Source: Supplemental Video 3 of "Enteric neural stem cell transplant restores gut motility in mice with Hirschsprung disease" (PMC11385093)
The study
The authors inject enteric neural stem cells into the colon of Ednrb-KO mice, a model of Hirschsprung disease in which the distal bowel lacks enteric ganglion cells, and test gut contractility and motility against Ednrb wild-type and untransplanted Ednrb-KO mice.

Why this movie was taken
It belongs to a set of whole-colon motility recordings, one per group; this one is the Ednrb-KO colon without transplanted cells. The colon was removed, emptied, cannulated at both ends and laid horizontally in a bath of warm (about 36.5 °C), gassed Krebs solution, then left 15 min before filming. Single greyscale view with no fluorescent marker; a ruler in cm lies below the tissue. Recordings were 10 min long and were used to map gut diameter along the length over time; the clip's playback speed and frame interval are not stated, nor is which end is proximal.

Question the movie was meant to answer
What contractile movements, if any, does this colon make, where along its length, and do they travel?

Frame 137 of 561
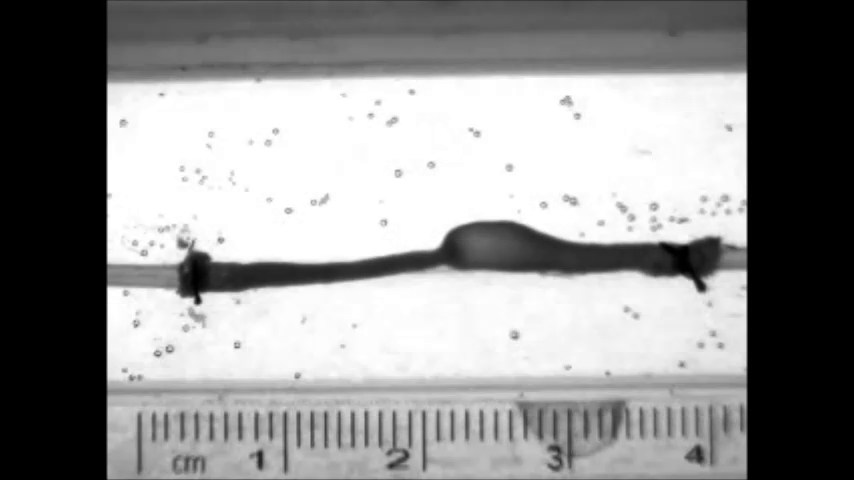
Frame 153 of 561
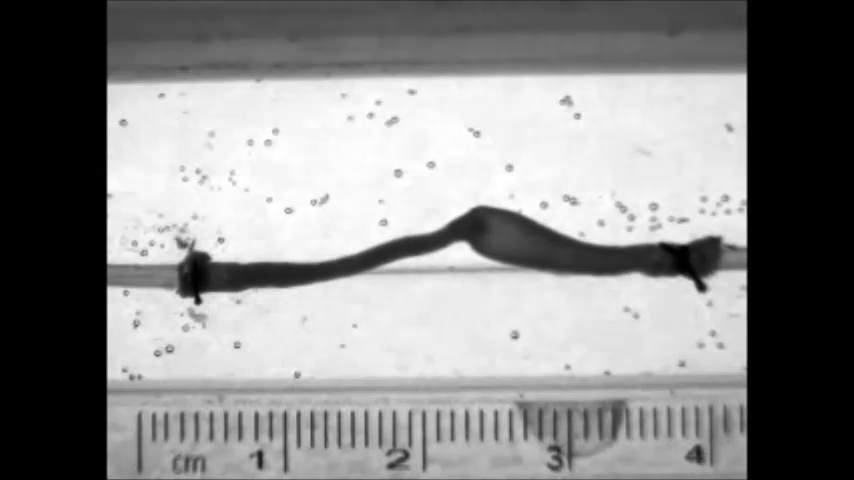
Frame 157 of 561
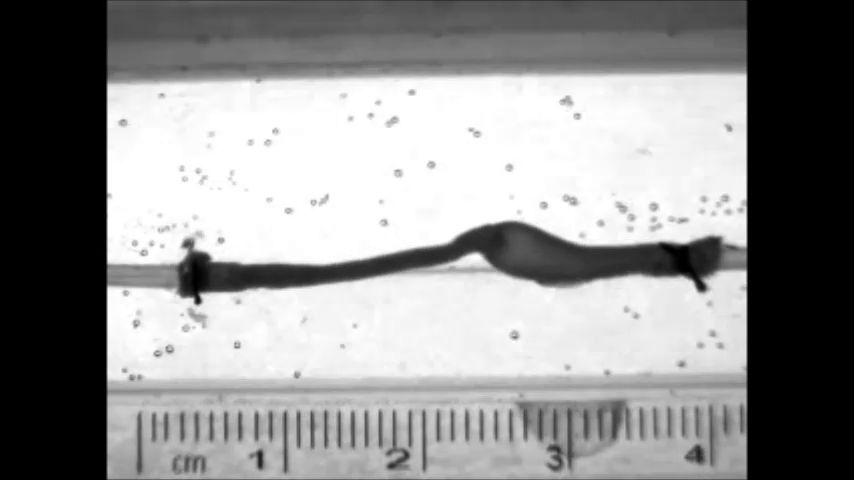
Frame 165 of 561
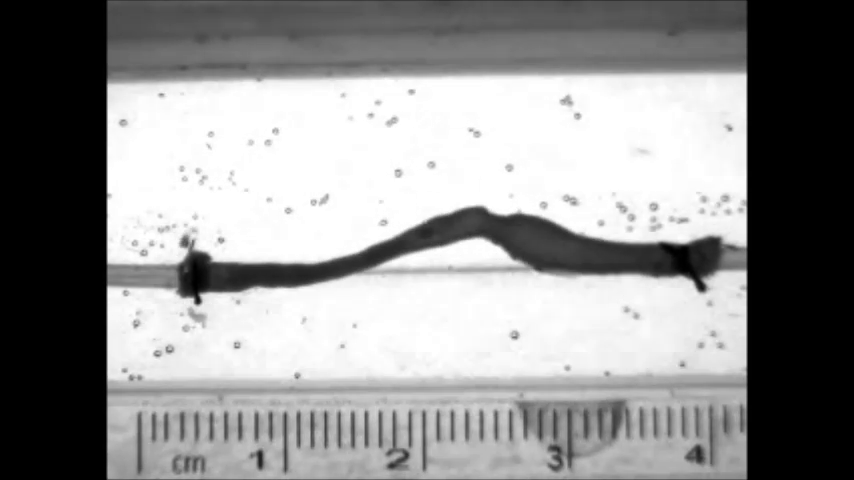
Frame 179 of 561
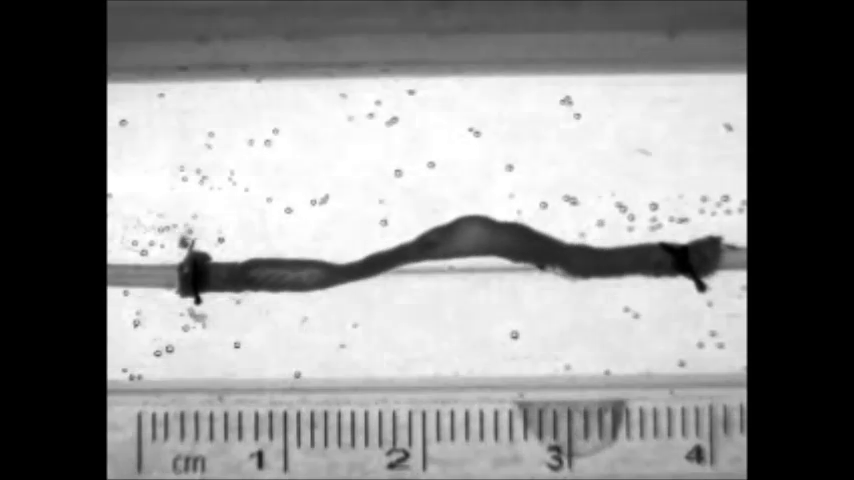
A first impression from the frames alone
Release comes at the same place and load in both waves, not after the same time. Seen: wave 1 reaches 2.0 cm near frame 121 and yields near 162 (about 41 frames). Wave 2 reaches it near 377 and yields near 432 (about 55 frames). Both yield with the front near 2.5 cm and the bulge 3.8-4 mm wide, and both buckle upward shortly before. The wall just behind the front opens while a ring at the front briefly persists (165, 433) and muscle nearer the 1 cm end stays closed. Inference: a position or load limit fits better than a fixed contraction duration. Stretched muscle could yield, a local inhibitory reflex could fire at the edge of surviving innervation, or the buckle could change the mechanics. The persisting ring may partly be a kink. Only two events.

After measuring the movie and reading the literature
Two slow squeezes give way at one spot
In one mouse colon lacking distal gut nerves, both of two slow squeezes filled the same bulge and suddenly gave way with the front at nearly the same place, although the second took longer; two events cannot show whether place, stretch or speed sets the moment of release.

The tests that would decide the cause (outlet load, pressure, nerve blockers, more cycles) cannot be run on this file. What follows is 2 of 2 events in one colon.

In this untransplanted Ednrb-KO preparation a slow contraction starts near the left tie, closes the tube behind it and fills a bulge at 2.2-3.0 cm. The narrow stretch to the right shows only fine ripple. This happens twice, 270 frames apart.

The first reader's measurements hold. Just before release the front is at 2.50 and 2.46 cm and the bulge is 3.87 and 3.90 mm. From the front reaching 2.0 cm, release takes 43 and about 60 frames. The tube reopens first at 2.1 cm, behind the front, and a waist lingers near 2.5 cm. One correction: the wall at 0.8-1.1 cm opens only 5-16 frames later; it is 1.3-1.9 cm that stays shut and relaxes slowly.

The inference is weaker than it looks. Bulge width and front position follow one curve in both waves, so agreement in place brings agreement in bulge, and a place limit cannot be separated from a load limit. A sharp width threshold fits poorly: the bulge reached or passed its release width 4-8 frames earlier in both waves without release. The second wave is also 1.5 times slower, so a slower programme ending at the same place fits too. Durations differ by only 1.2-1.4 fold when counted from 0.9, 2.2 or 2.3 cm, and by up to 1.6 fold from 1.5 cm.

I mildly favour yielding of the newly closed wall against the filled bulge, with backflow, but neither was measured, and outer volume falls by several per cent at release instead of staying constant. Reopening begins where resting diameter steps up, which would also suit a boundary in nerve supply; untested. Buckling precedes both releases but fell back in both waves without release.

In the wild-type movie, 0 of 6 full squeezes stall in view. The transplanted movie is unresolved: some early fronts look slow and my tracker failed. There is no second untransplanted movie.

Figure 6A plots these events, ending at the same place; the passages read give only counts, speed, distance and pressure. Supplement pages 3-4 were not viewed. The nearest work opened, PMC7040375, describes triangular contractions with a closed rear in normal mouse colon; passive backflow is known in rabbit. What is left is a small observation: the same release place, twice, in one colon.

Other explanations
1. Slower whole programme with the same end place, no load trigger (about 25%). For: speed ratio 1.5 and duration ratios 1.2-1.6 agree. Against: does not itself explain abrupt reopening from the invaded end while 1.3-1.9 cm stays shut for 10-96 more frames.
2. Local inhibitory reflex or edge of surviving innervation (about 10%). For: rest diameter steps from about 2.1 to 2.7 mm near 2.1 cm, with a dark spot there; reopening starts there. Against: untested; no staining or drug.
3. Buckling changes the mechanics (about 10%). For: lift precedes 2 of 2 releases and the waist is at the bend. Against: in both waves lift fell back to 6 px without release.
4. Chance agreement of two events, or none of these (about 10%).
5. Spliced frames or segmentation error: excluded by raw frames and the duplicate check.

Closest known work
PMC7040375 (opened at passages), nearest: mouse colon diameter maps at varied outflow pressure. Same: triangular long-distance contractions because the proximal part stays contracted while the front advances, preceded by relaxation; pattern depends on distension. Differs: not aganglionic; passages read do not report abrupt release at a repeatable front position.
PMC3997013 (opened at passages): rabbit distal colon. Same: contraction pushes fluid into a distending bolus, and fluid flows passively back afterwards. Differs: rabbit, pressure recorded, no distal block.
PMC9801298 (opened at passages): cell therapy of aganglionic mouse colon; no such motor event in the passages read.
PMC10954649, PMC4732685, PMC10163357: search results only, not opened.
Left as new: only the repeat of release position in 2 of 2 events in one Ednrb-KO colon, with failure starting just behind the front.

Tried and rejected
Front stuck at the dark spot (2.05 cm) and only dragged right: the dark edge rides the front to about 2.55 cm and reappears near 2.0 cm within 2-3 frames of release. But in wave 1 a lower-margin tag stays near 1.96 cm by eye, frames 121-149, while the foot reaches 2.22 cm, so the squeeze does advance along the wall. Not checked in wave 2. Shadow or luminal material is unresolved. Automatic tag map was swamped by the front's corner. Automatic front tracker on KO+cells failed.

